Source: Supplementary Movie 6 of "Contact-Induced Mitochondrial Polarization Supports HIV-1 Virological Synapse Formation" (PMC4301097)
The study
The authors mix HIV-1-infected human CD4 T cells with uninfected target T cells, and use fixed and live imaging to ask how the contents of the infected cell are arranged with and without cell-cell contact.

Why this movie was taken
It is one of a set of live recordings following infected cells mixed with targets. Infected cells carry a virus with GFP fused to the structural protein Gag (green); their mitochondria are stained with MitoTracker (red, labelled in the opening frame). Targets are probably unlabelled. White outlines are drawn on the images, apparently around cells. The text does not say whether the infected cells here are Jurkat or primary CD4 T cells. No drug treatment is mentioned. Widefield maximum-intensity projections, one every 2 min, at 37°C; stated duration 62 min; opening frames may be label stills. Scale bar 5 µm.

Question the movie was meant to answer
How do the cells move relative to one another, how long do any contacts last, and does the distribution of mitochondria and Gag in the infected cell change over time?

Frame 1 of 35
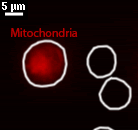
An HIV-1-infected CD4 T cell sits near several probable targets, and the experiment asks whether meeting one reorganises its interior. The infected cell makes Gag, the structural protein that assembles into virus particles at the plasma membrane; Gag-GFP reports where it gathers. In other work, viral Env on infected cells binds CD4 on targets, and Gag, Env and receptors collect at the contact, a virological synapse that passes virus on efficiently. At immune synapses, T cells also move their microtubule-organising centre and mitochondria toward the partner, where mitochondria supply ATP and buffer calcium. Whether infected cells do likewise is what MitoTracker can test here.

For now the infected cell is unengaged. It is rounded, about 12 µm across, and roughly 5 µm of open space separates it from the nearest outlined cell, about 8 µm wide. Its mitochondria are already uneven: the densest mass lies off-centre, on the side away from the neighbours, with weaker signal toward them. The nucleus probably confines mitochondria to this pocket of cytoplasm, though the projection blurs individual organelles. The two nearest outlined cells, lacking MitoTracker signal, almost touch each other. Gag is not evident in this mitochondria-labelled opening still, so its distribution cannot yet be judged.

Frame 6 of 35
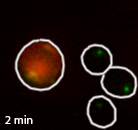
The infected cell is already making Gag before it touches any target: Gag-GFP fills its cytoplasm diffusely and collects in a few patches near its edge. The largest patch borders the mitochondrial mass and another faces toward the targets, so Gag has not been drawn to one side. These are probably membrane assembly sites or Gag held on internal membranes, which this projection cannot separate.

From 0 to 2 min the patches all shift the same way round the cell, by roughly 20–40°. That suggests the loosely attached cell is turning, rather than Gag being transported separately. The densest mitochondria now lie closer to the cell's middle, probably from the same turn, and a 4–5 µm gap still separates it from the nearest target.

The targets are more mobile: two now touch and a third has moved closer. Each carries a Gag spot, probably virus captured earlier or from elsewhere, since none touches this donor. The second target's bright spot, new at 2 min, could be fresh capture or a spot previously out of focus.

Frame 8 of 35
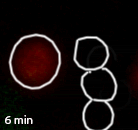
The targets are gathering into a chain while the infected cell stays unengaged. By 4 min the second target touches the third, and by 6 min that junction has widened and flattened, so these motile T cells are probably adhering to one another. The donor keeps an open gap of roughly 4–6.5 µm, which fluctuates rather than steadily closing.

Until 4 min the donor's two main Gag patches keep shifting the same way round the cell, by another 15–20°, which supports slow turning of the whole cell. The first target's Gag spot fades and moves toward its donor-facing side, while the second's stays bright.

At 6 min Gag in all the cells nearly disappears and the mitochondria dim and blur together; such a simultaneous change almost certainly reflects lost focus, not Gag release or mitochondrial depolarisation, so neither distribution can be judged here. A second MitoTracker-labelled cell, probably another infected donor, now appears beyond the targets.

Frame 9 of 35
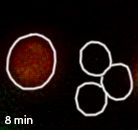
The targets rearrange while staying attached: the middle cell shifts about 5 µm away from the donor, the third closes up by a similar distance, and the chain folds into a compact cluster. Both junctions persist but swing round the cell surfaces. This fits T cells crawling with actin while weak adhesions let their contacts slide. Their different directions rule out simple stage drift.

The donor remains unengaged, and its gap to the nearest target widens from about 4 to 6.5 µm, with no sign that the targets are drawn to it. The donor itself has edged nearly 4 µm away from them since 0 min; the nearest target moved about 2 µm the same way, so some of this may be shared drift. The middle target instead now lies beside the second MitoTracker-labelled cell, which also shows some Gag, supporting its identity as another donor. Contact there cannot be judged, because most of that cell is out of view.

The donor's mitochondrial signal partly recovers along with its Gag, supporting lost focus at 6 min. Mitochondria are spread broadly, somewhat denser on the side away from the targets, while Gag is mottled, its edge patches still unresolved.

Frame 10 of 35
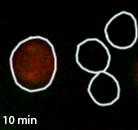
The target cluster is coming apart, showing that at least some adhesions between these T cells are brief. At 8 min one target bridged the other two. By 10 min only two still touch, across a narrow junction of about 2–3 µm, and the third sits just clear of them. One match is that the bridging cell crawled about 14 µm in 2 min; the targets could instead have exchanged places, or the bridging cell may have slid about 4 µm while one neighbour left view and a new cell entered. Any of these paths needs at least one cell moving about 5–7 µm/min, within the range known for motile T cells. With no labels and one image every 2 min, the earlier claim that the same junctions persisted and slid is also less certain.

No target now lies beside the second donor, so any contact there was short-lived. The main donor stays rounded and about 5 µm from its nearest target. Its mitochondria remain broadly spread, with a denser patch away from the targets, and Gag is diffuse. Neither has polarised, though blur hides Gag patches and target-associated spots.

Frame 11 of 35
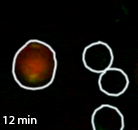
The donor's interior is readable again and shows no polarisation toward the targets. Two Gag patches stand at roughly opposite ends of the cell, neither on its target-facing side, and the mitochondria form a broad central mass that reaches toward the larger patch. Gag and MitoTracker sharpen together, so the brightening is probably returning focus rather than new assembly or a metabolic change. The dense mitochondrial patch of 10 min lay where this larger Gag patch is now, so Gag and mitochondria probably share that side of the cell.

The targets keep moving without engaging the donor, whose gap to the nearest one widens from about 5.5 to 7 µm. The touching pair most simply stayed together through 2 min, drifting 1–3 µm, while the third target left and another cell entered. A shift of all three cells by about 9 µm would also fit. A faint Gag fleck lies in the upper target, near the target–target junction, but it is no brighter than flecks outside the cells, so it cannot be followed as captured virus.

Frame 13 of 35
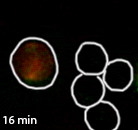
The targets regroup into a tighter cluster, while the infected cell remains unengaged and unpolarised. The lower target crawls about 3 µm to touch the chain by 14 min, then about 7 µm more by 16 min, wedging in on the donor-facing side. It forms a flat, roughly 4 µm junction with the upper target, which moves about 3 µm itself, leaving the cell already there behind the new pair. A faint Gag spot riding in this target supports its identity, and a fourth follows. This probably reflects actin-driven crawling with weak, remodelling adhesions.

The donor's gap stays near 7 µm until 14 min, then falls to about 5 µm, mainly because targets advance. Its larger Gag patch keeps its place, so turning has paused, and the mitochondria still lean toward it, not toward the targets. Joint dimming of both markers probably reflects focus.

The displaced target lies within about 1 µm of the second donor, which shows a bright Gag spot at 14 min. Contact is possible, but that cell is mostly out of view.

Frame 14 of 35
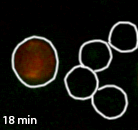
One target is now approaching the infected cell more closely than at any earlier time point, yet the two remain unengaged. The middle target advances about 3 µm and roughly halves the gap, from about 5 to 2.5 µm, while still touching the upper and lower targets. The lower target follows by about 4–5 µm, so these cells probably crawl while keeping loose adhesions. One approach cannot distinguish attraction to the donor from chance motility.

The fourth target has most simply swung about 10 µm around the upper one, losing its contact with the middle target and keeping only a narrow touch. That requires about 5 µm/min, plausible for a T cell, though exchange with an unseen neighbour is possible. It has left the second donor's side, so any contact there was probably brief.

The main donor shows no anticipatory polarisation: its larger Gag patch holds position, and mitochondria stay broad and central. The faint Gag signals in targets are too near background to follow.

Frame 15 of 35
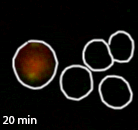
The targets are exchanging partners as one edges nearer the infected cell, still without touching it. The middle target advances about 1.5 µm, narrowing the gap from roughly 2.5 to 1.5 µm, a change small enough to be ordinary wandering. The lower target, which had been following it, instead moves about 3 µm toward the upper and fourth cells and breaks that contact. Such differing paths argue against a shared pull toward the donor. The fourth target's narrow touch with the upper one broadens into a junction of about 4 µm, while the upper–middle contact thins to a near touch, so adhesions are probably forming and releasing within minutes.

The donor remains unpolarised despite the close neighbour. Gag sharpens into two patches at roughly opposite ends, in the same places as at 10–12 min, probably through better focus, and neither faces the target. The mitochondria are concentrated centrally and extend toward the larger Gag patch.

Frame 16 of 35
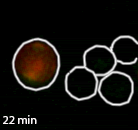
The targets are tightening into a compact cluster and binding one another, not the infected cell. The middle target backs off about 1 µm and settles against the upper one, turning their near touch into a flat junction of roughly 4 µm. The lower target returns by about 1 µm to touch the upper cell and lie almost against the middle one. The upper–fourth junction persists, so that adhesion has lasted at least 2 min. These small, inward movements probably reflect actin-driven crawling plus membrane adhesion, which flattens cells where they meet.

The donor's gap reopens slightly, from about 1.5 to 2 µm, so the close approach at 20 min did not lead to engagement. Its two Gag patches keep their opposite positions, and the mitochondria remain central, still extending toward the larger patch rather than toward the targets. The upper target's faint, diffuse Gag signal is too near background to call virus uptake.

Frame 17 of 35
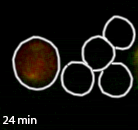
The target cluster now moves largely as a unit and brings one cell to the infected donor's edge: the middle target's gap falls from about 2 to under 1 µm, the closest yet, though both outlines stay separate. The middle, upper and lower targets each shift about 2 µm in a similar direction while the donor hardly moves, so stage drift is unlikely. Crawling cells are probably towing or pushing their adherent neighbours. Most of this movement runs past the donor, which again argues against directed attraction.

Adhesions keep remodelling. The upper–lower touch broadens into a junction of about 3 µm, the lower and middle cells part slightly, and the fourth target moves nearly 5 µm, apparently sliding around the upper one while still attached.

The donor has not polarised despite this proximity. Gag keeps its two opposite patches, and the mitochondria remain broad and central; their dimming probably reflects focus. The second donor reappears close to the lower and fourth targets, but contact cannot be resolved.

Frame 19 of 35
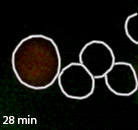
The infected cell has made its first apparent contact with a target. By 26 min the middle target crawls about 2 µm to meet the donor, forming a junction of roughly 2–3 µm. By 28 min it has slipped about 2 µm along the donor's edge, leaving only a 1–1.5 µm touch. This probably reflects a weak, sliding adhesion; Env–CD4 binding could hold it, but so could ordinary adhesion molecules or chance apposition.

The donor does not visibly reorganise: at 26 min the larger Gag patch is still about a quarter-turn from the junction and the mitochondria remain broad and central. In companion recordings from the same study, where the junction lasts, mitochondria and Gag crowd to the contact within about 2–4 min, so a response of that size could have begun here by 28 min. Both markers dim and blur together then, probably through focus, which hides small shifts, but roughly half of each signal still lies on either side of the cell.

The target also keeps its 4 µm junction with the upper cell, while the fourth separates by 26 min, then leaves at about 3 µm/min. The lower target nears the second donor, beside a Gag spot at 26 min, but contact is unresolved.

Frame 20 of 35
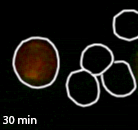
The infected cell loses its first target without forming a stable synapse: the middle target withdraws about 2.5 µm, leaving a gap of roughly 3 µm. Contact was outlined only at 26 and 28 min, so it lasted more than 2 but less than 6 min. The donor barely moves, so the target probably crawled off or was pulled by its neighbours. Its junction with the upper cell survives, shortened from about 4 to 3 µm, so that adhesion outlasts the one with the donor. Any Env–CD4 binding was probably too sparse to hold against the target's motility. In other live imaging, infected T cells likewise make many transient contacts that mostly do not lead to stable adhesion (PMC6334456).

The brief touch left no visible polarity in the donor. As focus returns, the larger Gag patch reappears beside dense mitochondria, roughly a quarter-turn from where the target touched, with mitochondria otherwise broad and central. The departing target carries no Gag above background, though transfer of a few particles could go undetected.

The cluster tightens meanwhile: the middle and lower targets nearly meet, and the fourth turns back by about 3 µm.

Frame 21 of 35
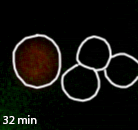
The target that withdrew is edging back to the infected cell but has not touched it again. The middle target moves about 1.5 µm toward the donor, cutting the gap from roughly 3 to 1 µm. The outlines of the donor and upper target widen along with its own, so this apparent broadening probably reflects blur rather than spreading. The three clustered targets shift about 1.5–2.5 µm in a partly shared direction while the donor stays almost still, so they probably crawl and tow one another. Their adhesions keep adjusting: the upper–middle junction lengthens from about 3 to 4 µm, the upper–lower one shortens slightly, and the middle and lower cells part again. The fourth target is gone, most simply because it crawled out of view.

The donor remains unpolarised as far as can be judged. Mitochondria stay broad and central; the larger Gag patch fades, but MitoTracker dims with it, which favours defocus over Gag release. The diffuse Gag-GFP haze outside the donor is strongest farther away from it, so it probably comes from another, out-of-focus infected cell.

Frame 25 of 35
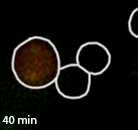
The infected cell has engaged the same target again, after a hesitant approach. The middle target comes edge to edge with the donor at 34 min, a possible brief touch, then backs off to roughly 1 µm and 2 µm at 36 and 38 min. It then crawls about 2.5 µm to form a junction roughly 2.5–3 µm long by 40 min. The donor barely moves, so target motility probably makes and breaks these contacts. The upper target follows by about 1.5 µm, its 3–4 µm junction intact throughout, so their adhesion outlasts these encounters. The lower target had left the cluster by 34 min, most simply crawling about 8 µm to join a newcomer near the edge of view, though exchange is possible.

The donor has not polarised, at most 2 min into this contact. The larger Gag patch reappears where it was before fading, supporting defocus, and lies about a quarter-turn from the junction. Mitochondria stay broad and central. Gag in the target remains near background, so transfer cannot be judged.

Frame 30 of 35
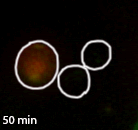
The infected cell loses the same target a second time and is touched again, so encounters so far are short and repeated. The 40 min junction shrinks to about 1.5 µm by 42 min and has opened by 44 min, giving a contact of more than 2 but less than 6 min, like the first. The target backs off to about 4–5 µm at 46 min, then returns about 2–3 µm per frame to touch edge to edge at 50 min. The donor stays nearly still, so target motility probably makes and breaks contact, against adhesion too weak to hold it.

The two targets remain joined, pivoting around each other, though their 3–4 µm junction narrows to about 1 µm by 50 min.

The donor shows no lasting reorganisation. As focus improves, its two Gag patches reappear at opposite ends, neither at the touch, and the mitochondria are central, leaning toward the larger patch. MitoTracker is dimmer than when similarly sharp at 12 and 20 min, probably through bleaching. Gag in the targets remains near background. Gag signal at the edge of view since 46 min probably belongs to another infected cell.

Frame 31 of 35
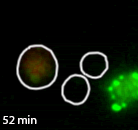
The infected donor loses its third touch with the target, and a second cell with far more Gag moves in. The middle target shifts about 2–2.5 µm, reopening a gap of roughly 2–2.5 µm, so this touch lasted less than 4 min. The upper target moves nearly 3 µm in a similar direction, while their narrow contact persists and the donor hardly moves. The pair probably crawls or tows itself away, still bound more durably to each other than to the donor.

The donor remains unpolarised: its larger Gag patch keeps its place, while the opposite patch fades, perhaps through focus. The mitochondria draw into a more compact central mass inside a narrower outline, as they did in the sharp views at 12 and 20 min, so this is probably better focus rather than a response to the touch.

The newcomer shows diffuse Gag plus bright clusters along its visible edge, probably assembly sites or virus held at the surface. If the faint signal at the edge of view since 46 min was this cell, it advanced about 10–12 µm in the last 2 min, plausible for a motile T cell. It lies about 3 µm from the upper target without clear contact, so those clusters need no contact with this pair. Its mitochondria cannot be judged against such strong Gag.

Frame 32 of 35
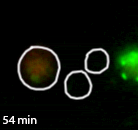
The Gag-rich newcomer crawls past the target pair without engaging it. Its visible body shifts about 7 µm, at roughly 3–4 µm/min. It now lies beside the upper target, still separated by about 3 µm. Its Gag clusters change as it moves: fewer stand apart along the edge, and a broad bright mass lies on one side. The cell probably turned or changed shape, carrying surface Gag with it, because this reshuffling took only 2 min and involved no visible contact. With much of the cell out of view, this is not evidence of polarisation. A faint MitoTracker tint within it fits another infected donor, although strong Gag-GFP could spill into that signal.

The two targets move about 1.5 µm together, but their narrow contact, which had joined them since 22 min, thins until the outlines only just fail to meet. With tight outlines drawn here, a touch too thin to see cannot be excluded. The main donor stays nearly still and unengaged, its gap to the middle target about 2 µm. Its larger Gag patch and central mitochondria hold their places, so the third touch left no visible reorganisation after 4 min.

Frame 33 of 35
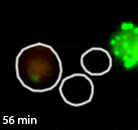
The two targets are now clearly apart, after about 30 min joined since 22 min. The middle target shifts about 1.5 µm while the upper one stays put, so their centres move about 1 µm farther apart and a gap of just under 1 µm shows between them. Their contact had thinned over several frames, so the adhesion probably weakened gradually and then gave way to crawling.

The middle target also lies closer to the main donor, about 1 µm away but not touching. All three outlines are drawn larger here, so part of this approach may not be real. The donor stays unpolarised: its larger Gag patch and central mitochondria keep their places.

The Gag-rich newcomer shifts about 5 µm along the upper target and comes within about 1–2 µm, without clear contact. Its Gag resolves into many clusters across the visible surface, with the largest at opposite ends rather than nearest the target. They probably mark assembly sites or retained virus, and better focus explains some of the change, so the broad mass at 54 min was probably partly blurred clusters.

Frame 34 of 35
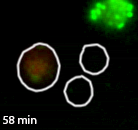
The Gag-rich newcomer leaves the upper target without having clearly engaged it. Its near edge retreats about 11 µm while its body also moves sideways, roughly 5–6 µm/min, and the gap reopens from 1–2 to about 5 µm. Its Gag clusters now group at one side, with others spaced around the opposite edge. This suggests that the cell turned as it crawled, carrying surface Gag along, since fresh assembly would probably take longer. In other work, migrating infected T cells hold Gag at their rear (PMC2965768); here the clusters are not confined to the trailing side.

The two targets shift less than 1 µm and stay about 1 µm apart, so their separation persists. The middle target again lies about 2–2.5 µm from the main donor, although a tighter donor outline exaggerates this retreat. A faint Gag spot on its donor-facing side is no stronger than one outside the cells, so it does not show transfer. The donor remains unpolarised, with its larger Gag patch dimmer but in place and its mitochondria central.

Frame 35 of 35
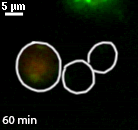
The two targets rejoin and the middle one returns to the infected cell's edge, ending the hour with another near encounter and no stable synapse. The middle target shifts about 4 µm past the donor, closing the gap from roughly 2–2.5 to under 0.5 µm. Their outlines nearly meet without a flattened junction, and a slightly larger donor outline exaggerates the approach. The same target forms a junction of about 2.5 µm with the upper one, so their separation was temporary: crawling had probably interrupted an adhesion that readily re-forms.

The Gag-rich newcomer crawls mostly out of view, so its Gag distribution cannot be judged.

The donor's two Gag patches remain at opposite ends and its mitochondria central, neither facing the target. Contacts of less than 6 min thus left no visible polarity. That does not show that this cell cannot polarise. In companion recordings from the same study, lasting junctions drew mitochondria and Gag to the contact within about 2–4 min, so weak or unstable adhesion may matter here as much as short duration. Small transfers of Gag could also escape detection.

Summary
Infected CD4 T cells make Gag, which assembles into virus at the membrane; in other work, Env–CD4 binding can hold infected and target cells together while Gag gathers at their contact. Here the donor already carries diffuse Gag and edge patches at 0 min, before contact. It probably turns slowly until at least 4 min and edges nearly 4 µm away from the targets by 8 min. It then stays nearly still while the targets crawl, cluster and exchange partners. One target touches it at 26–28 min, possibly at 34, again at 40–42 and at 50 min, then comes to within 0.5 µm at 60 min. Target motility probably makes and breaks these contacts. Two targets meanwhile stay joined from 22 to 52 min, barely part at 54, stand clear at 56–58 and rejoin at 60. From 12 min, whenever focus permits, the donor's larger Gag patch keeps its place, usually with a second patch roughly opposite. Its mitochondria lean toward the larger patch in many frames and form a compact central mass in the sharpest ones. A Gag-rich, probably infected cell passes from 52 min without clear contact.

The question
The movie answers this partly. Targets do most of the moving, and donor contacts are brief: those at 26–28 min (frames 18–19) and 40–42 min (frames 25–26) lasted more than 2 but less than 6 min, and the touch at 50 min (frame 30) less than 4 min. Neither mitochondria nor Gag visibly redistributes toward a target: at each of these contacts the half of the donor facing the target held only 50–54% of either signal. In a companion recording with a lasting junction, that share rose from below half to about two-thirds by 4 min and over 80% at its highest, and another donor polarised visibly between 2 and 4 min. So the longer contacts here reached the time at which stable ones can already show polarity, and produced none visible in this one cell. This fits earlier evidence that stable contact directs the remodelling (PMC3848349). Changing focus, probable MitoTracker bleaching, 2 min sampling and projection could hide small or axial shifts.

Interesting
First, two targets stayed together for about 30 min, far longer than either bound the donor, although uninfected CD4 T cells typically form only transient contacts with one another (PMC5068534). Infection may weaken adhesion, for example by Nef or Vpu lowering surface receptors, or these targets may simply be stickier. I am fairly sure of the difference here, assuming the unlabelled cells were followed correctly, but not of its cause; many labelled pairs, with Nef- or Vpu-deleted virus and integrin or CD4 blockade, would test it.

Second, the donor hardly moved after 8 min while its neighbours crawled. In other work Nef impairs T cell migration (PMC4594015), but the Gag-rich cell moved quickly, so poor attachment or health is as likely. Tracking infected and uninfected cells with a viability dye and Nef-deleted virus would separate these.

Third, the larger Gag patch kept its place beside the mitochondria from 12 to 60 min. It could be a stable assembly platform near the microtubule-organising centre, or internalised virus. My confidence in its persistence is moderate and in its nature low; confocal imaging with centrosome and surface-Env labels, plus nocodazole, would help.

